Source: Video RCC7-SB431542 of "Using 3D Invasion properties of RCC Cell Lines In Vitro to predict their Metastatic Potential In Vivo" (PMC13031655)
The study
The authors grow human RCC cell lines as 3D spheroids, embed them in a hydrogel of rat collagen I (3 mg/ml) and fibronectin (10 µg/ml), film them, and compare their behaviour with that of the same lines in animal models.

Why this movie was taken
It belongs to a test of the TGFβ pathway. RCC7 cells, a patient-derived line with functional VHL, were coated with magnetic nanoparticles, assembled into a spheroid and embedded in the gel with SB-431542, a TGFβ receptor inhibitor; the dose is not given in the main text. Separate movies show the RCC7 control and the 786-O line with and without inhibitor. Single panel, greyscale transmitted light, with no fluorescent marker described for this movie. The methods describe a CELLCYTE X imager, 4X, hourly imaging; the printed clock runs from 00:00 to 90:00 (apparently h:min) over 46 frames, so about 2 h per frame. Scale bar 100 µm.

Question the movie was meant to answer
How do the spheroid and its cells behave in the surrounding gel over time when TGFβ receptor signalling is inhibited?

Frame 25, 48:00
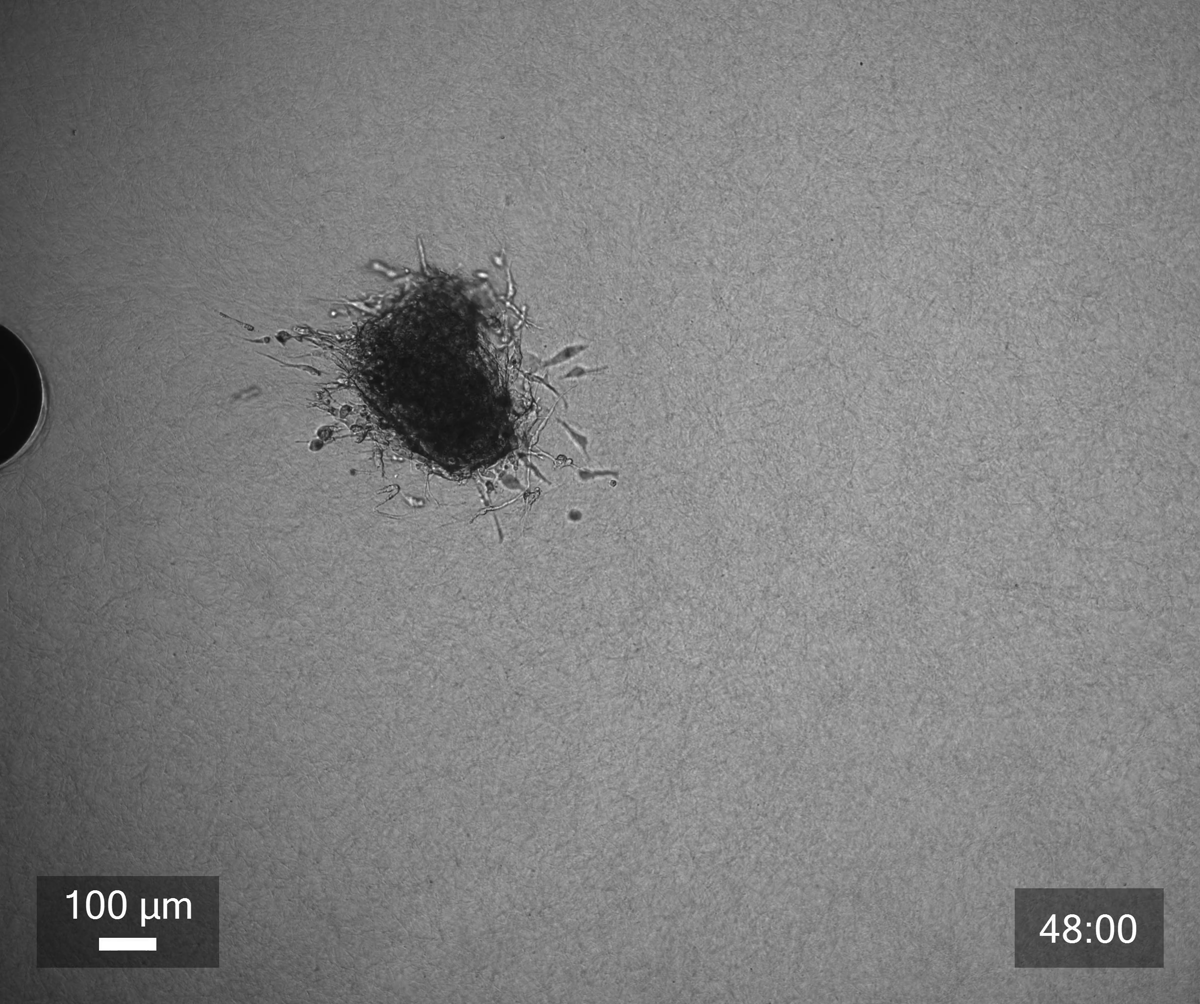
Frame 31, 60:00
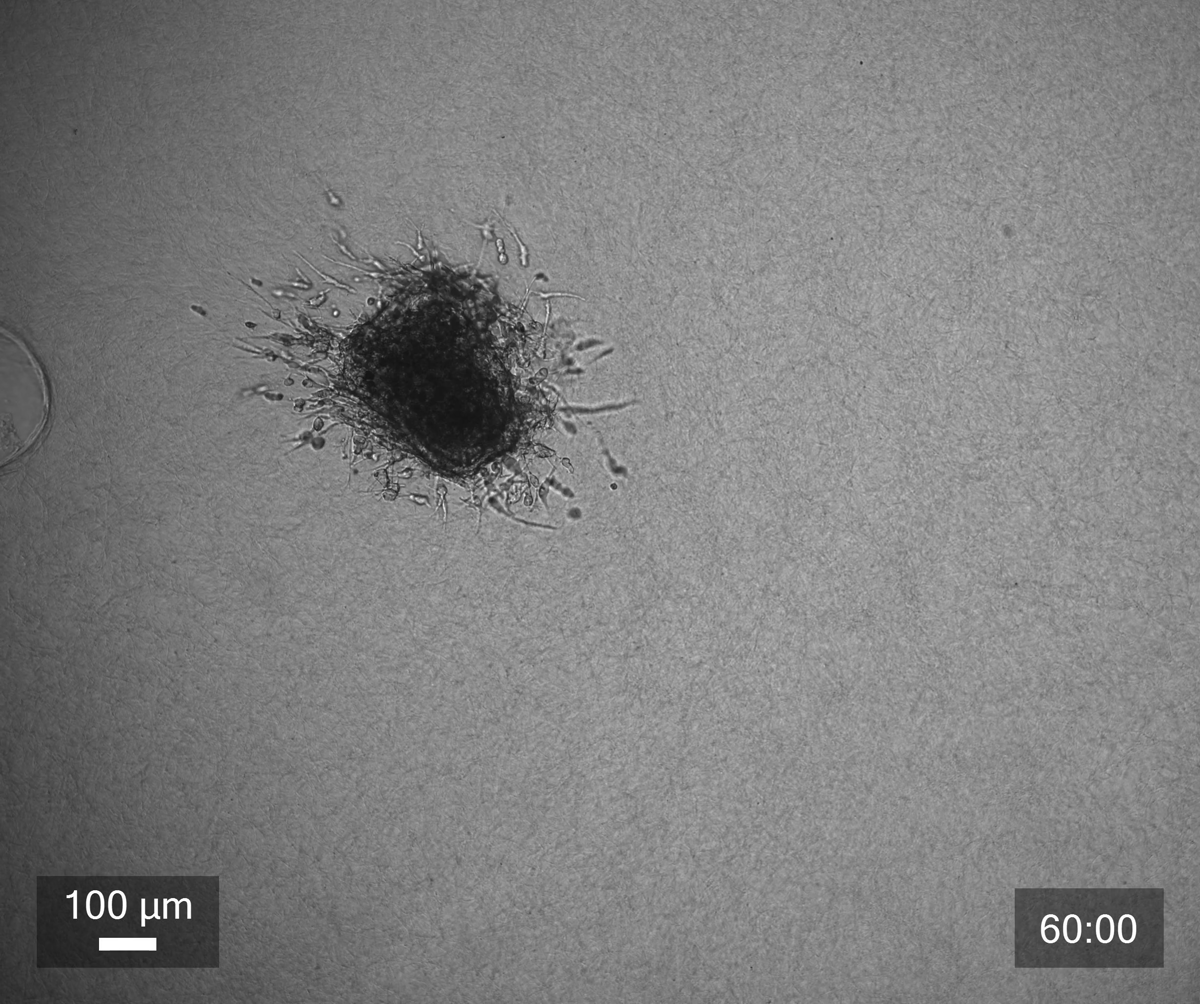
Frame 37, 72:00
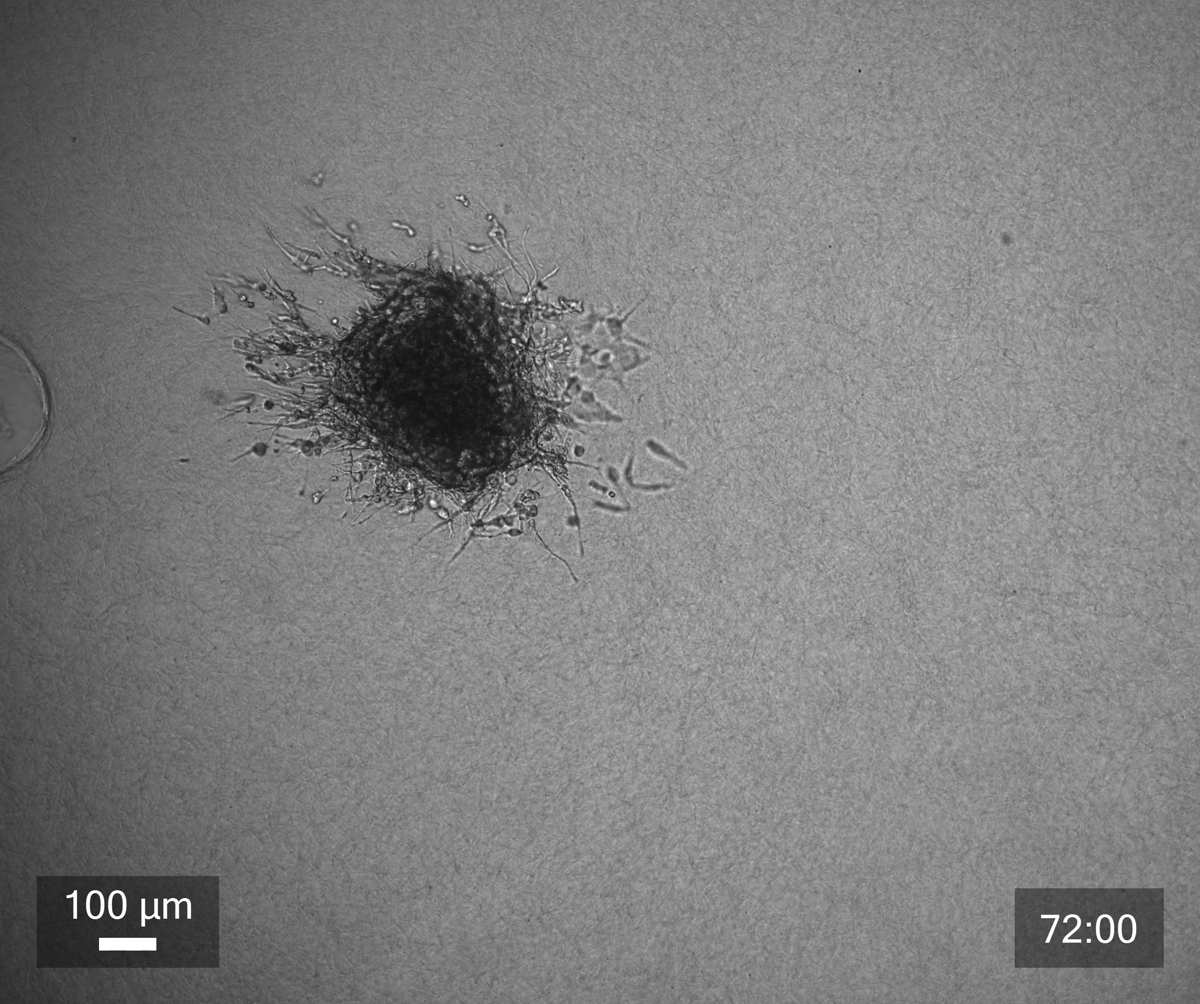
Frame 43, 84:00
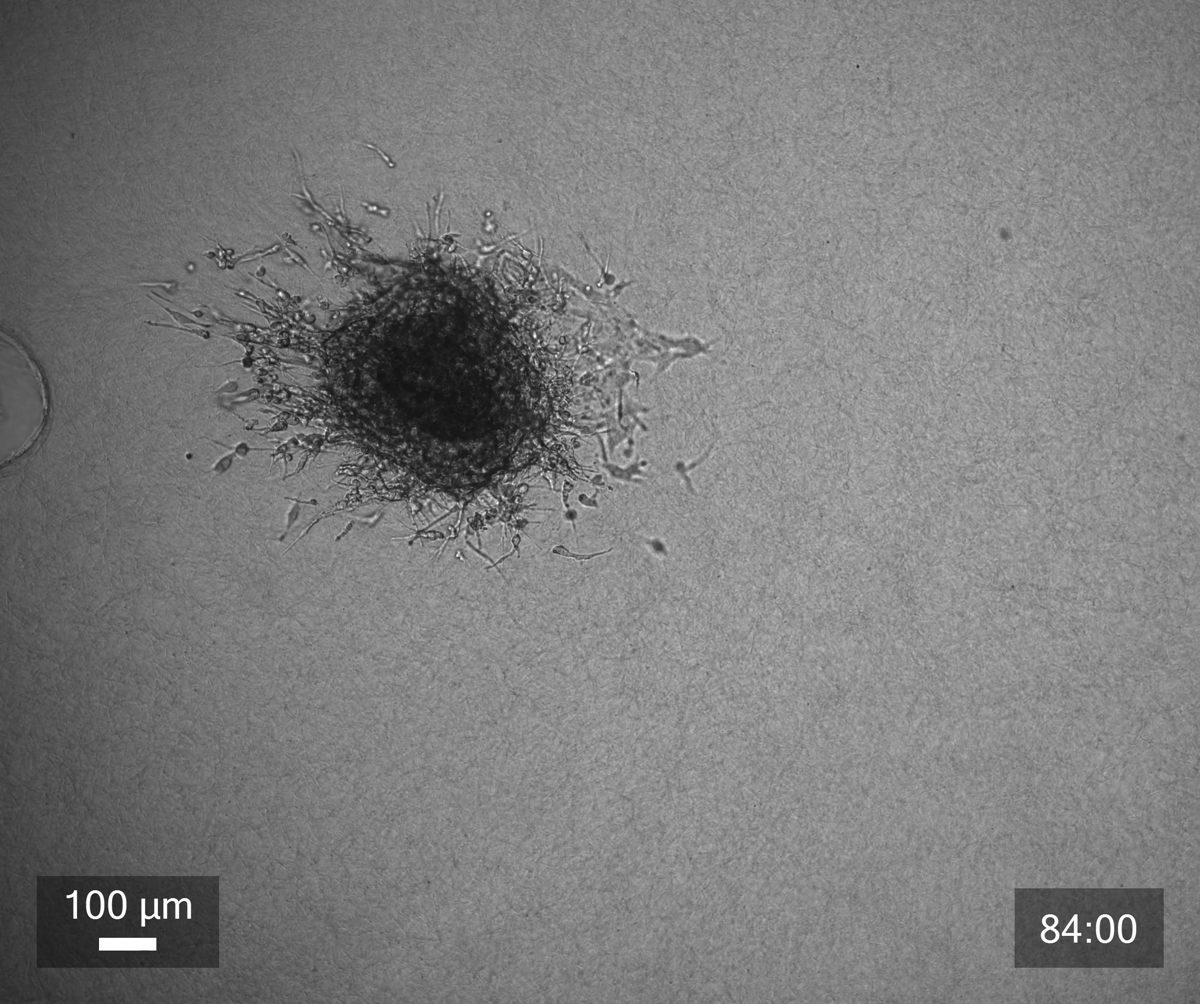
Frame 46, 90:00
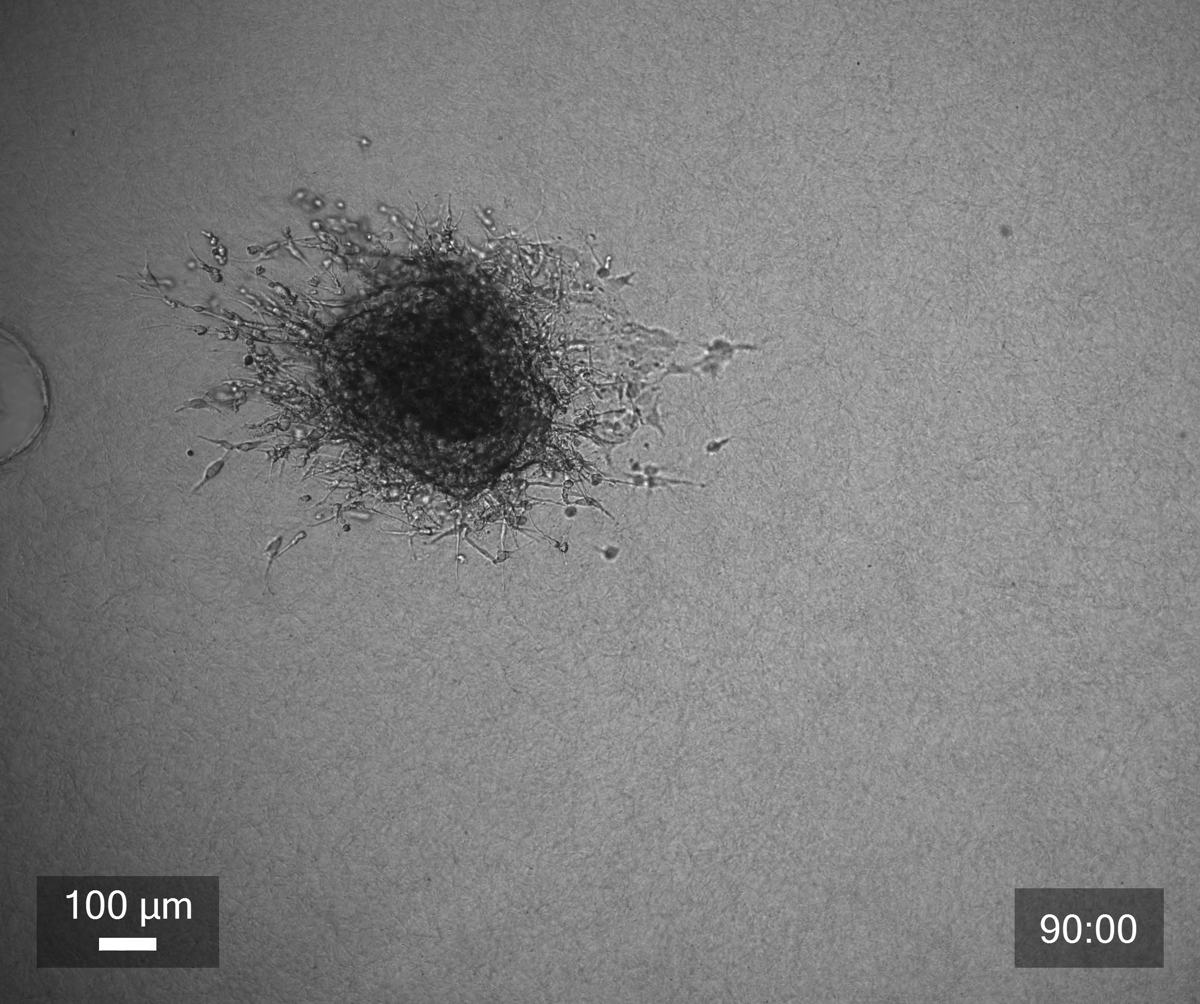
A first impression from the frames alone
One spheroid under one inhibitor invades in two modes, set by location. Seen: on the fibre-facing flank, RCC7 cells leave as narrow spindles and loose parallel files. On the opposite flank, from about 64:00, they become broad, angular, touching cells that by 84:00-90:00 narrow into a linked strand with a leading cell. Both flanks share the same drug, age and cell line, so TGFβ receptor inhibition alone cannot set the mode. Inference: local matrix geometry (aligned fibres, or a flatter surface at the gel base) selects single or connected invasion. This would also confound the apparent contrast with the sheet-like control.

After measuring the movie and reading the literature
One tumour spheroid sheds single cells and sheets
One kidney-cancer spheroid under a TGFβ-receptor blocker sent out separate spindle cells on one side and, later, a thin patch of touching cells on the other; collagen direction does not explain this consistently, and four other spheroids also showed sheets together with single cells.

Two limits come first. No z-stack exists, so the depth of the two cell populations is untested, and my indirect depth measures did not separate the flanks. There is one treated RCC7 spheroid.

In that spheroid the first reader saw something real. Collagen to the west is radially aligned before any cell leaves (+0.31) and to the east weakly tangential (-0.14); 32 random blank-gel sectors scatter around 0.01 with sd 0.07. West cells stay elongated, in loose files. In the east, broad, angular, touching cells appear from frames 33-35 (about 64-68 h), and a strand with a cell at its tip projects by frames 40-46. Radial order in the east falls from +0.41 at frame 31 to +0.01 at frame 44, then returns to +0.20; the west goes from +0.45 to +0.30 and +0.25.

The split is not clean. Until frame 31 the east shed single spindles as radial as those in the west, across tangential fibres. The mode therefore changed with time on one flank. Sharp spindles also overlap the late patch, and low radial order occurs in sectors without an evident sheet.

Sheets and single cells occur together in 4 of 4 other movies opened. Fibre alignment as the selector is contradicted in 2 of those 4. In the RCC7 control an already aligned flank (+0.22 to +0.28) produced an early sheet, and 786-O with inhibitor spreads as a sheet in its most aligned, though weakly aligned, sector. The 786-O control and Video 2 look loosely compatible with the rule. In the RCC7 control, sheets are in focus while thick branches and part of the core are blurred, so the forms differ in depth in that one movie. I infer, at about 50%, that sheets spread along a plane and spindles move inside the fibre network.

The logical point survives: one drug with two modes means TGFβ receptor blockade alone cannot dictate mode. It may still alter how much sheet forms. Height in the gel is a fair possible confound for comparing single movies, but the paper claims only reduced extent at 5 µM, n = 8.

The paper does not discuss mode, fibres or depth; its Fig. S4A nevertheless pictures connected areas with loose cells, treated and untreated. The nearest opened work, PMC10753497, shows one melanoma spheroid making interface sheets and strands or single cells in porous collagen; PMC8887745 shows biased invasion along radial fibres. This is a new instance of known behaviour, useful mainly as a caution for this assay.

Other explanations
1) Local fibre alignment selects mode (about 20%). For: main movie W +0.31 with spindles, E -0.14 with a sheet; 786-O control has its big sheet in W (-0.06) and spikes or strands toward its aligned S/SE (+0.16 to +0.20), and Video 2 has its large early sheet in W/SW (-0.18). Against: RCC7 control SE was aligned beforehand (+0.22 to +0.28) yet gave a sheet by frames 16-22; 786-O + SB has sheet and strand in its most aligned sector, NE +0.15/+0.16, though that alignment is only at the top of the blank-gel range; main E shed radial spindles across tangential fibres for about 60 h. Alignment may orient cells even within sheets: RCC7 control SE +0.30 versus W sheet +0.03 at frame 46.
2) Density or time switch without a special plane (about 20%). For: E order drops only after frame 31. Against: W covers a similar area to E at frames 31-40 and stays more radial.
3) Uneven subpopulations (partial EMT, bead load) in a lobed spheroid (about 7%): untested.
4) Focus, drift or codec artefact (about 3%): the patch persists and deforms coherently over at least 12 frames.

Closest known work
Nearest, opened: PMC10753497. One melanoma spheroid gives sheet-like migration along a collagen-collagen interface and strands or occasional single cells in the porous 3D gel; density tunes the pattern. Same: two modes in one spheroid set by geometry. Differs: MV3 cells, engineered cleft, side-view imaging, no TGFβ inhibitor. Left as new: only the cell line and inhibitor, and a late switch from spindles to patch on one flank, seen once.
PMC8887745 (opened): one spheroid invades farther along radial than tangential fibres; measures distance, not single versus connected mode.
PMC5327465 (opened, abstract passage): pseudo-2D surface versus true 3D invasion in a 96-well assay, but in different cell lines.
PMC5058688 (not opened, search hit): TGFBR1 inhibition with Twist1 gives collective invasion.
PMC7502685 (could not be opened).

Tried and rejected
Component size as a collectiveness measure: saturates on both flanks. Contrast skew as a depth proxy: N +0.36 versus E -0.20, but E does not differ from W. Fine/coarse sharpness: small, transient difference. Radial order as a sheet detector: low also in S and NE without an evident sheet. Fibre alignment as a general predictor: contradicted in RCC7 control SE and 786-O + SB NE. Fixed illumination pattern as the source of left alignment: texture shifts between frames (zero-shift correlation about 0 to 0.18), blank-gel sectors are near zero, and other movies have other aligned sectors.

